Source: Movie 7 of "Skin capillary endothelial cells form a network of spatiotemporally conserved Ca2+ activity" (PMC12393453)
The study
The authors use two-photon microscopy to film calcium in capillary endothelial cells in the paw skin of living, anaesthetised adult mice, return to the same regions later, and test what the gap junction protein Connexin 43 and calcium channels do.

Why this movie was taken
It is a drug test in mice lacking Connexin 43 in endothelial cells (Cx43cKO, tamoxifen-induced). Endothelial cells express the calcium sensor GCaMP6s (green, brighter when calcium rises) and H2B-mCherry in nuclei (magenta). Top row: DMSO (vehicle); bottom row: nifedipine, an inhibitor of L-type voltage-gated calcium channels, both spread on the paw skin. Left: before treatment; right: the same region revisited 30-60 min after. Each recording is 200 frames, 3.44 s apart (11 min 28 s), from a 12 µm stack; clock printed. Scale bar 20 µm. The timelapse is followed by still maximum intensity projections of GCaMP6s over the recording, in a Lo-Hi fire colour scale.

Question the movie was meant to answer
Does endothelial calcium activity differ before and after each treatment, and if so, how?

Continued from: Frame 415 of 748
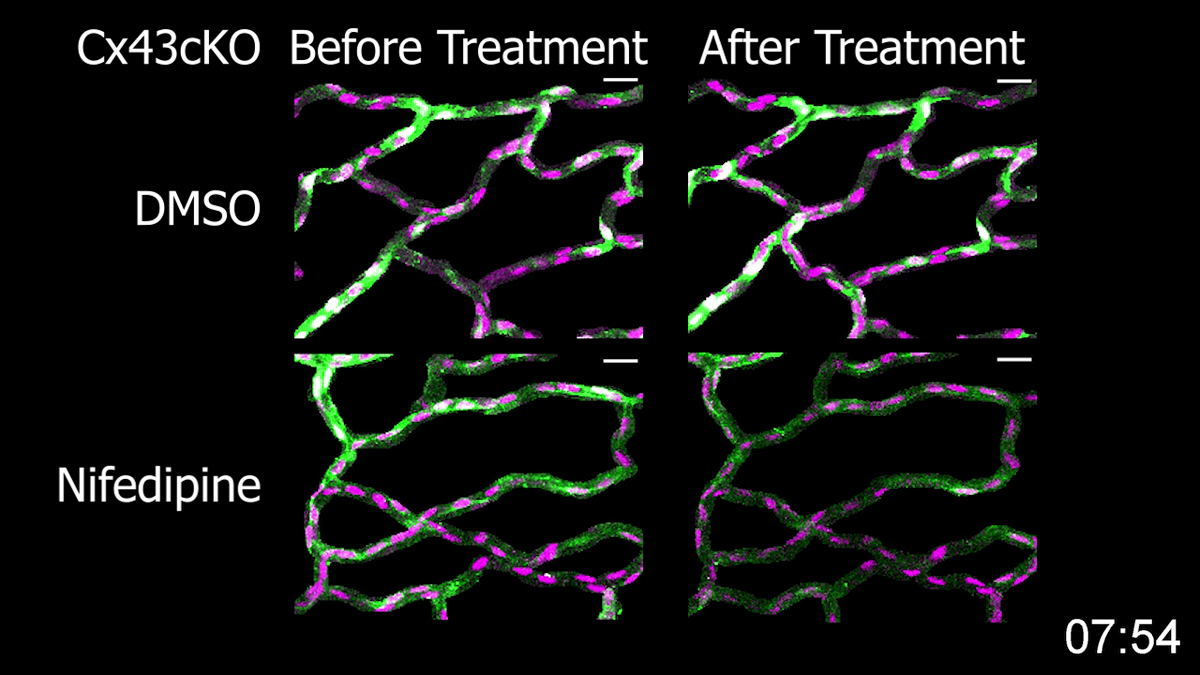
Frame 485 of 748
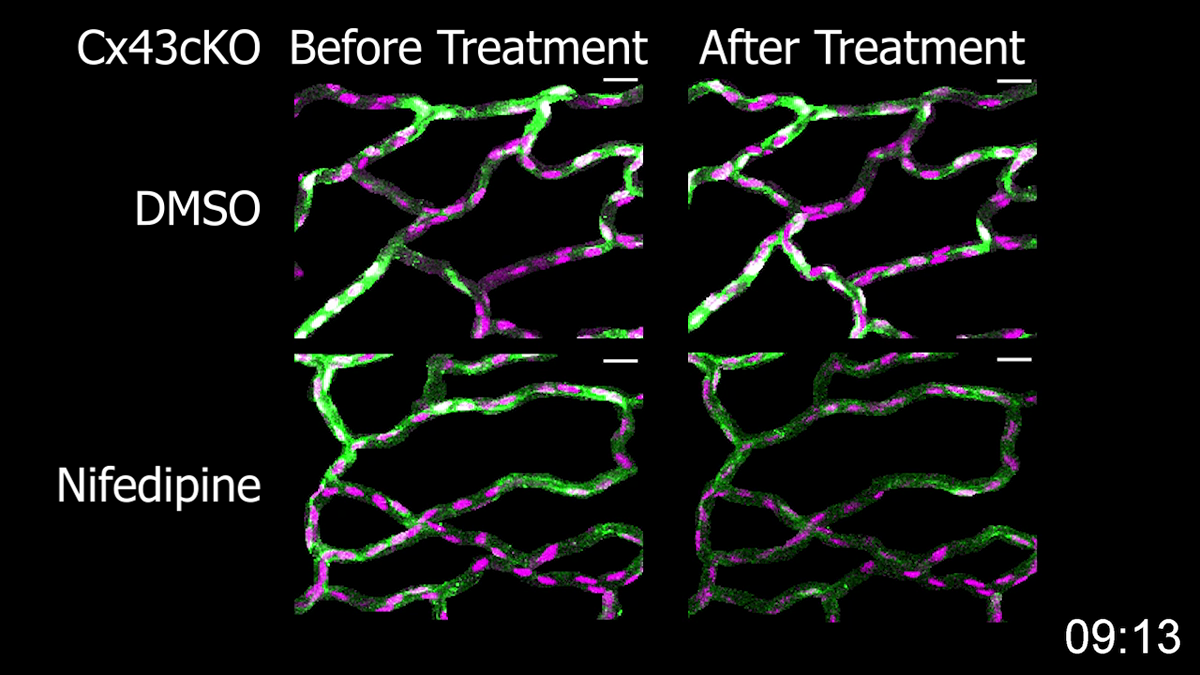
Endothelial cells start new calcium rises on both sides of each treatment, and some that had gone quiet fire again. Before DMSO, cells in the link below the upper right branch point, low since about 08:00, turn strongly GCaMP6s-bright: the upper part rises first at 08:46-08:49 and the whole stretch is bright by 08:56. That order, over two or three scans, could mean spread toward neighbours without Cx43, but one long cell or independent activation would look similar. The lower part of the thin connecting capillary is also bright again.

After DMSO, the matching link fades from about 08:15 and is dim by 09:13. Cells at the far end of the upper left branch brighten from 08:56, and endothelium at the upper end of the thin connecting capillary becomes very bright by 09:13, so vehicle leaves activity shifting among cells.

After nifedipine, the largest rise is in the right part of the upper capillary, which climbs from 08:39 to nearly twice its resting signal and is still elevated at 09:13. The left part of that vessel had risen at 08:25-08:42, and the short lower-right branch and bottom capillary show small rises. Activation therefore recurs along much of the upper network, yet the tissue stays much dimmer than before treatment.

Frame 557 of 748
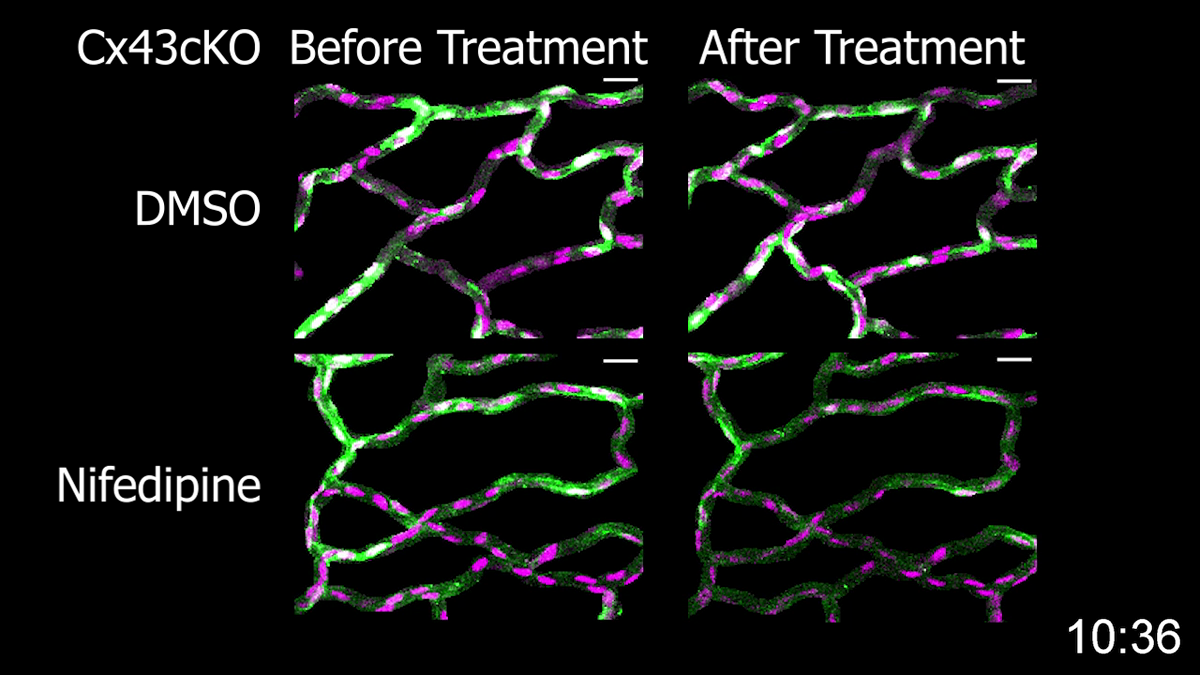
Endothelial cells end some long calcium elevations here while others renew theirs. Before DMSO, cells below the upper right branch point hold high GCaMP6s signal through about 10:26, then lose most of it by 10:36. This elevation of about a minute and a half, much longer than the earlier flashes, probably needs continued entry or repeated ER release; its decline shows that clearance still works. The thin connecting capillary has mostly dimmed too. After DMSO, cells at the left branch point of the upper capillary, bright through the recording so far, fade after 10:08, and the adjoining upper left branch, raised from 09:13, fades by 10:36. That loss shows that even minutes-long brightness is reversible calcium rather than fixed sensor level. The lower-left capillary remains high.

Before nifedipine, the right end of the upper capillary dips slightly around 09:37 and is fully bright again by 09:51.

After nifedipine, the left branch point becomes the most active site: cells just above and below it rise from about 09:13 and fluctuate at up to twice their resting signal for over a minute, and the left capillary joins from 09:34 to 10:05. The right part of the upper capillary settles by about 09:30. The drug therefore does not forbid prolonged activity, but it is confined to few cells and most stay dim.

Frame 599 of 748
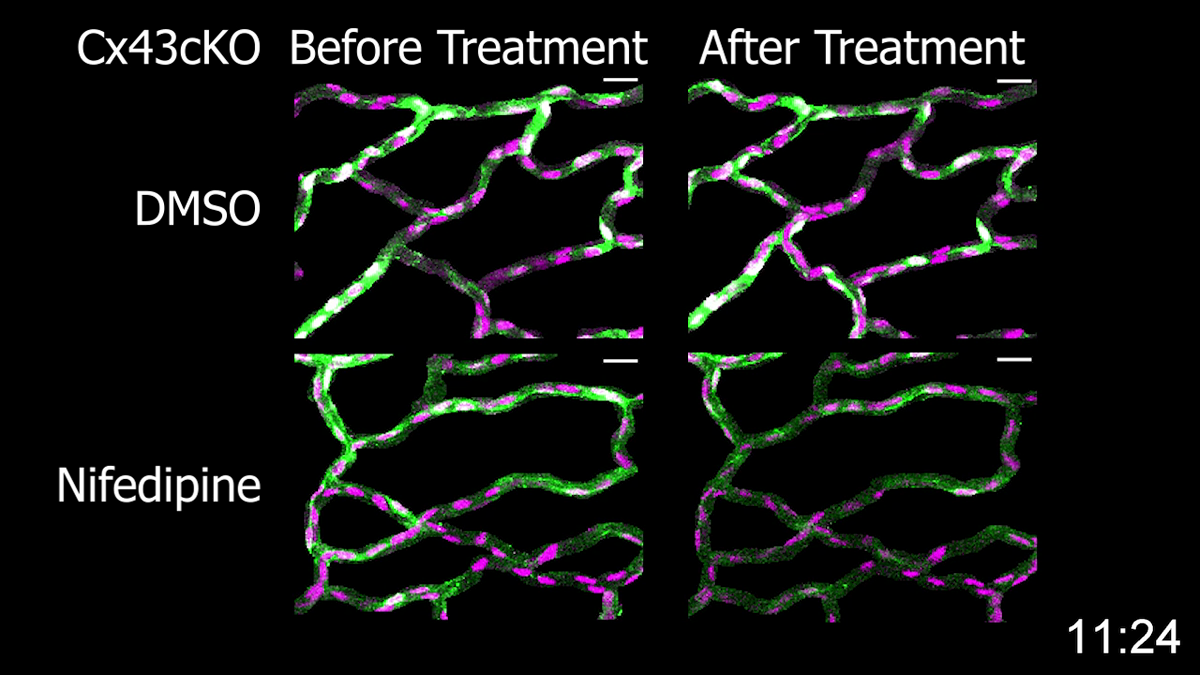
Through the last scans, endothelial cells are still reactivating, so activity has not run down in either untreated network. Before DMSO, cells below the upper right branch point stay lower after 10:36 apart from a brief partial rise near 11:07, and the thin connecting capillary brightens again at 11:14. After DMSO, the thin connecting capillary and the endothelium below its junction remain high, while the left branch point of the upper capillary stays dim. The image labelled 11:24 carries no new event: it repeats an earlier one, 08:56 in three panels and 01:05 in the nifedipine-treated region, so its sudden brightening near the upper branch points is not a calcium rise.

Before nifedipine, the lower-left cross-capillary loses its elevation after 10:39, a cell near the lower crossing is bright from 10:53 to 11:10, and the short lower-right branch rises from 11:00, so calcium again shifts among cells.

After nifedipine, the cell where the side branch joins the upper capillary fires again from 10:57 to 11:07, at the site of its 06:04-07:40 bout. Cells around the left branch point stay active through 11:21, and the bottom capillary shows a small rise. Most endothelium stays dim: a few cells retain repeatable activity, probably from ER release or unblocked entry.

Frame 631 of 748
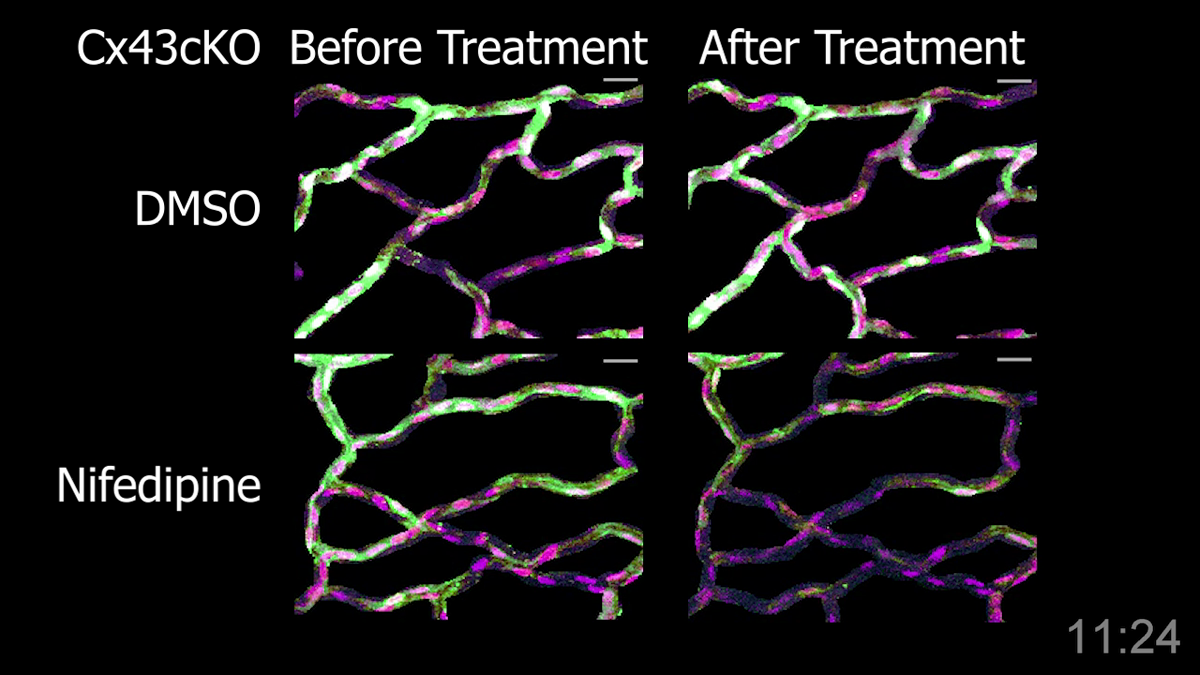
The endothelial cells show no new calcium event here: the clock stays at 11:24 while a held image, repeated from earlier in each recording, blends into a projection of each location's highest GCaMP6s signal, so the apparent brightening of dim cells is not a rise in calcium.

The emerging projection adds each cell's history. After nifedipine, much of the lower network still looks low, so many cells there probably never reached a strong peak in over 11 minutes, rather than being caught between spikes, though dimmer imaging of this side would lower peaks as well. Higher peaks begin to show along the upper and left capillaries, in the middle-capillary spot, and in parts of the bottom capillary and right-hand lower loop, mostly where residual activity appeared earlier. Before DMSO, a few stretches also look low, so quiet cells are not unique to the drug.

A peak map weights one brief spike like prolonged elevation, so it can reveal how many cells were recruited, but not their frequency or the route of calcium entry. The blend is too incomplete to compare levels closely.

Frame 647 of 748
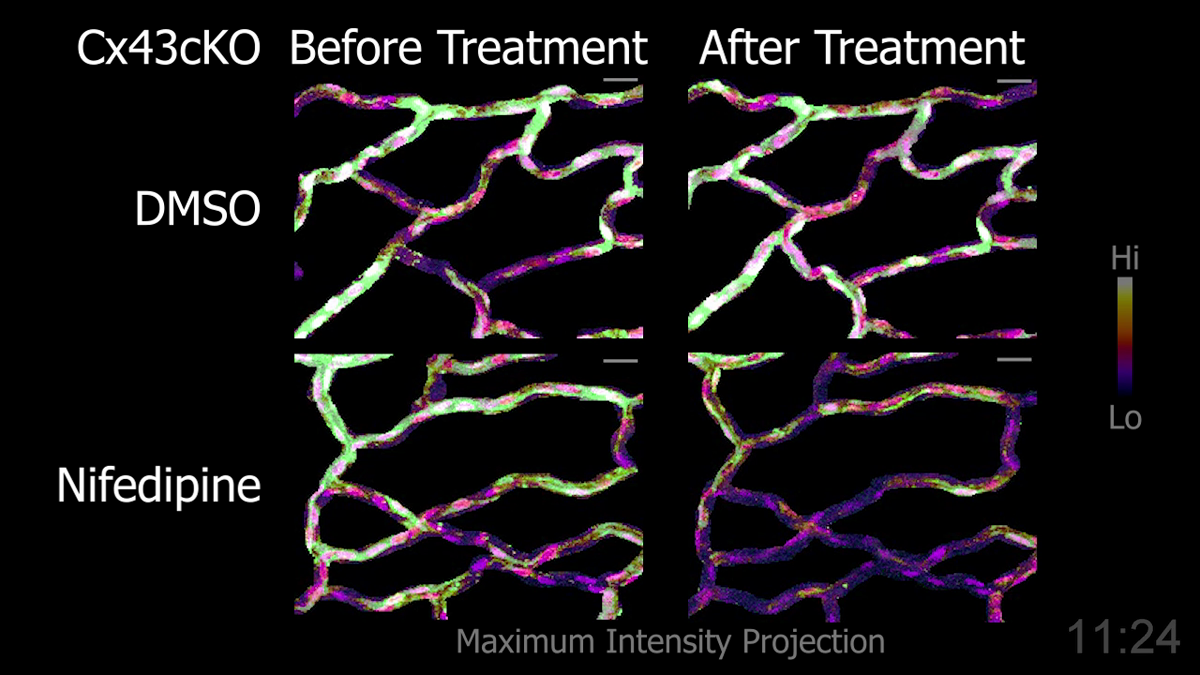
The endothelial cells show no new calcium event: the clock stays at 11:24 while the held image continues to give way to the peak GCaMP6s map, now labelled as such. What becomes clearer is where cells reached high calcium at any time.

After nifedipine, peaks concentrate along the upper capillary, the left capillary, the right part of the middle capillary and the right-hand lower loop, the stretches that fired during the recording. The right-hand connecting capillary and much of the lower crossing network stay low, but the connecting capillary was already fairly low in part before the drug. Surviving activity is therefore confined to certain vessel stretches, perhaps because those cells rely more on ER release or unblocked entry, or because drug exposure, flow or imaging depth differs locally.

After DMSO, the link below the crossing and the lower right capillary look higher than before, so vehicle does not reproduce the suppression. This remains provisional: H2B-mCherry nuclei still blended in can resemble mid-scale calcium, and sensor level also affects peak height.

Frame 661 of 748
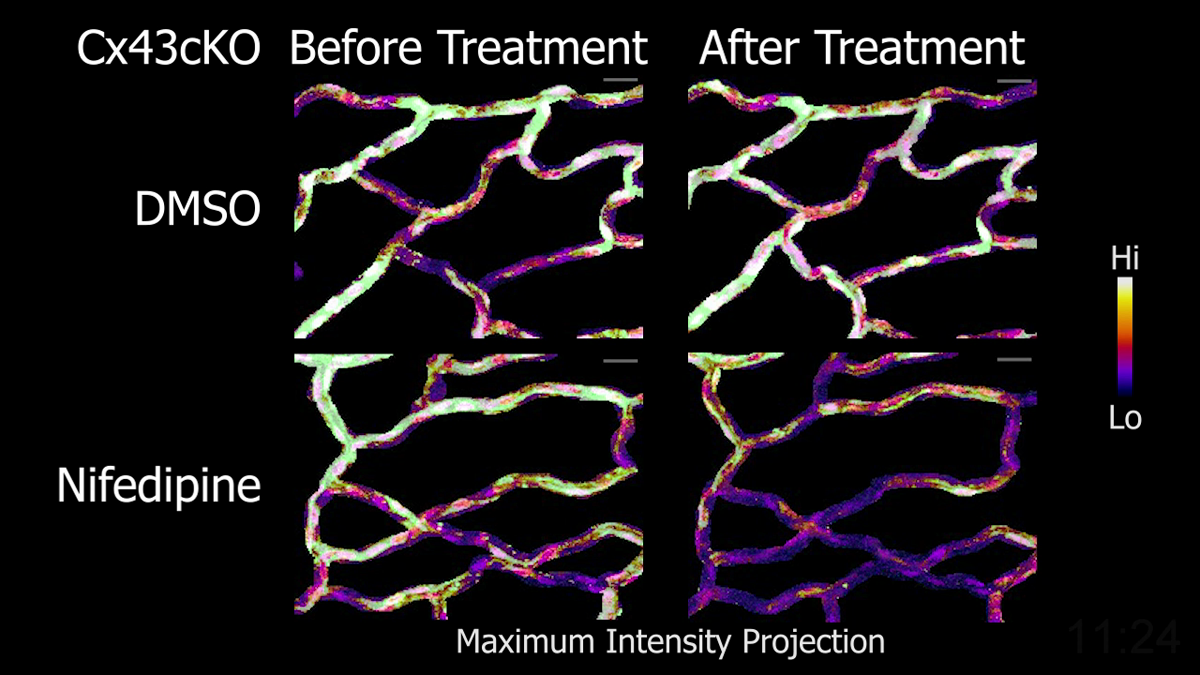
No new calcium event occurs in these endothelial cells: the peak GCaMP6s map is almost fully in, and its pattern hardly changes. Because the map returns to the same vessels, it shows where the treatment contrast is most informative. The lower-left cross-capillary reached high peaks along most of its length before nifedipine but shows mostly low ones after it. The H2B-mCherry nuclei there are also roughly 40% dimmer, so loss of calcium and poorer detection are hard to separate at that site. The upper capillary is better evidence: its nuclei lost less than a fifth of their signal, yet its mean GCaMP6s during the recording fell by over two fifths.

Suppression is graded: the upper capillary still has narrow high stretches, the left capillary keeps a strong streak, and the middle-capillary spot remains near the top of the scale. Probably many cells lost calcium entry, directly or indirectly, while a few kept ER release or another entry route. After DMSO, peaks rise in some stretches and fall in part of the upper capillary, a redistribution rather than network-wide loss. Residual blending still limits exact comparison.

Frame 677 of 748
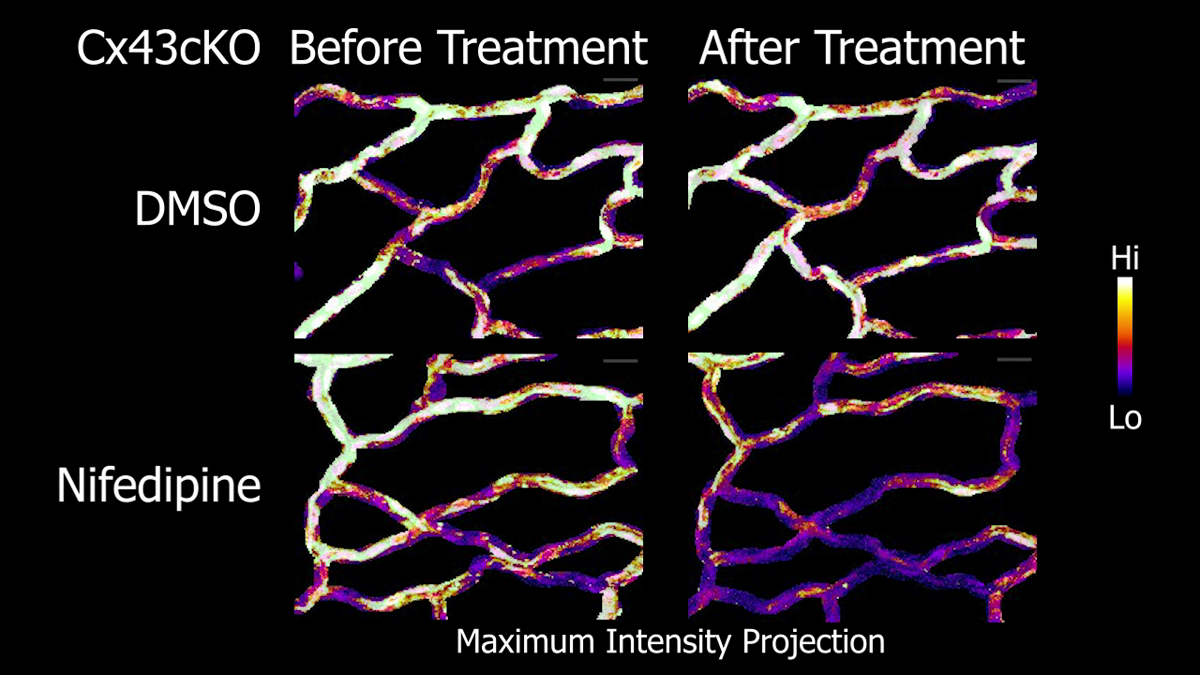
The endothelial cells show no new calcium event: the held image has nearly gone and the peak GCaMP6s map barely changes, so the contrast between sessions does not depend on the earlier blending. The cleaner map shows how local the activity surviving nifedipine is. In the upper, left and middle capillaries, high peaks form narrow streaks along the vessel axis beside low-peak wall. This fits single elongated cells, or their thicker regions around the nucleus, reaching high calcium without the whole tube doing so, though thin cell edges also give less signal.

Even the lower-left cross-capillary keeps a small patch at its left junction and a mid-level stretch at the crossing, so suppression there is incomplete. Probably many cells lost calcium entry, directly or indirectly, while a few kept another source. Before nifedipine and in both DMSO maps, many stretches sit near the top of the scale, so differences among strongly active cells could be hidden.

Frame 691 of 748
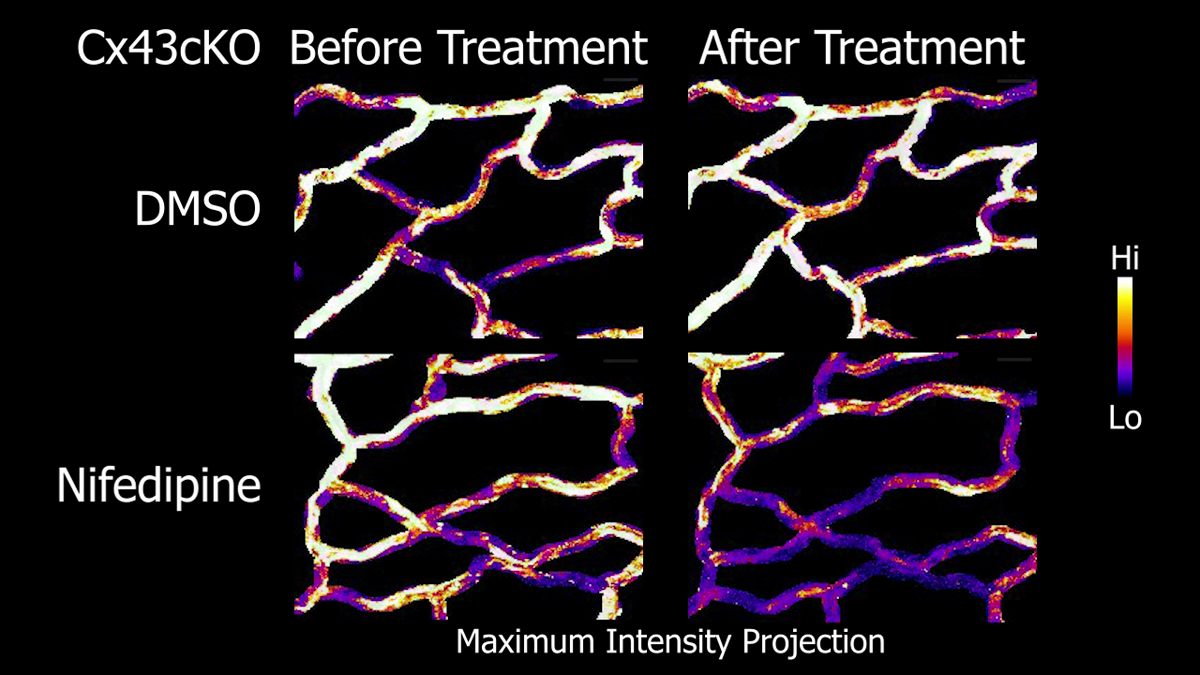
No new calcium event occurs in these endothelial cells; the blend into the peak GCaMP6s map is essentially complete and its pattern holds. One site ties the map to the recording: after nifedipine, the patch where the side branch joins the upper capillary reaches the top of the scale, at the place that fired several times and stayed active from 06:04 to 07:40. That cell can still reach high calcium and its sensor can still report it, so sensor was not lost everywhere. This does not rule out weaker detection of the region as a whole: H2B-mCherry nuclei are dimmer there too, by about half on the left side, so the map probably exaggerates the drop in calcium. Reduced calcium entry, through endothelial channels or indirectly, remains the likelier cause where the nuclei kept their brightness but GCaMP6s fell.

Peak height is not a count of firing. The thin connecting capillary, whose cells fired repeatedly before DMSO, reaches mostly low to high values there, but is near the top along much of its length after DMSO, whereas the persistently bright lower-left capillary is at the top both times. Single regions per treatment cannot show how consistent this is across mice.

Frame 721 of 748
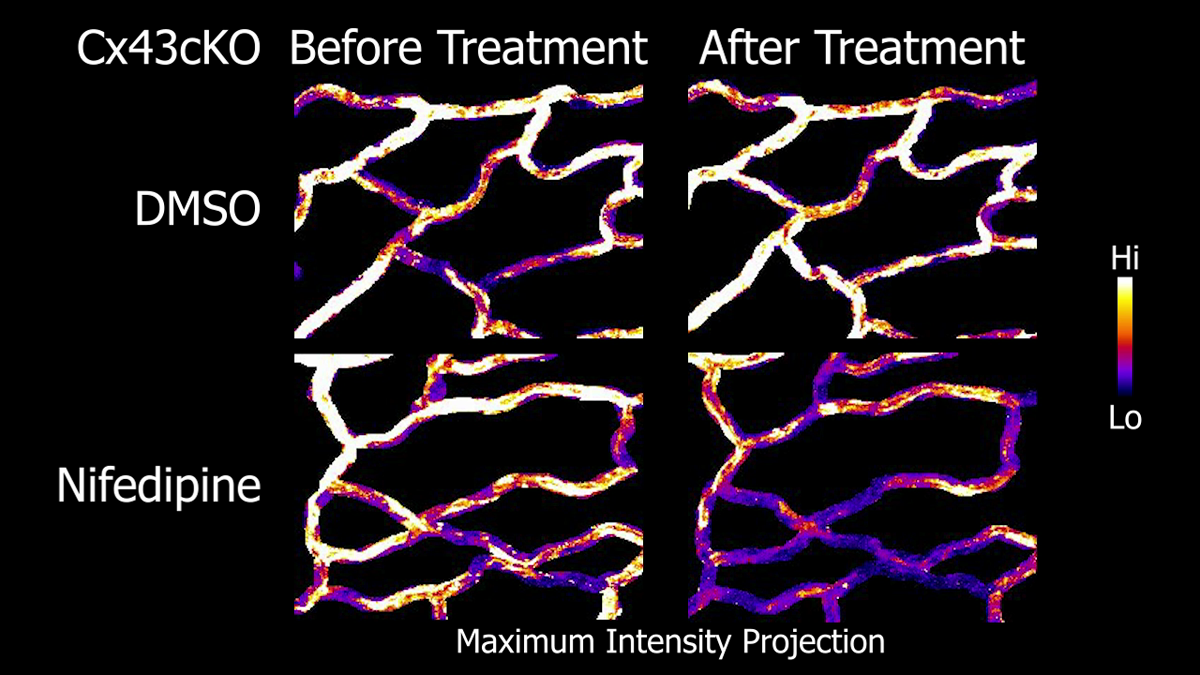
The endothelial cells show no new calcium event: the peak GCaMP6s map is now a steady still. Comparing vessels within it shows that nifedipine did not lower every cell's peak by the same proportion. The right part of the middle capillary still has a streak near the top of the scale, although nuclei along that vessel are much dimmer than before. The lower-left cross-capillary fell from near the top along most of its length to mostly low. Cells therefore probably differ in how much they depend on L-type entry, though uneven drug delivery, flow or imaging depth could contribute.

L-type channels open on depolarisation, and in other vessels gap junctions conduct voltage changes between endothelial cells [PMC8861442]. Losing Cx43 might leave some cells more depolarised and more reliant on these channels, but that is a guess. It fits a parallel recording in this study from mice that retain Cx43: a nifedipine-treated region there is sparsely active beforehand and shows no fall in GCaMP6s signal afterwards. One region each cannot prove the difference, but it suggests that nifedipine sensitivity appears when Cx43 is lost.

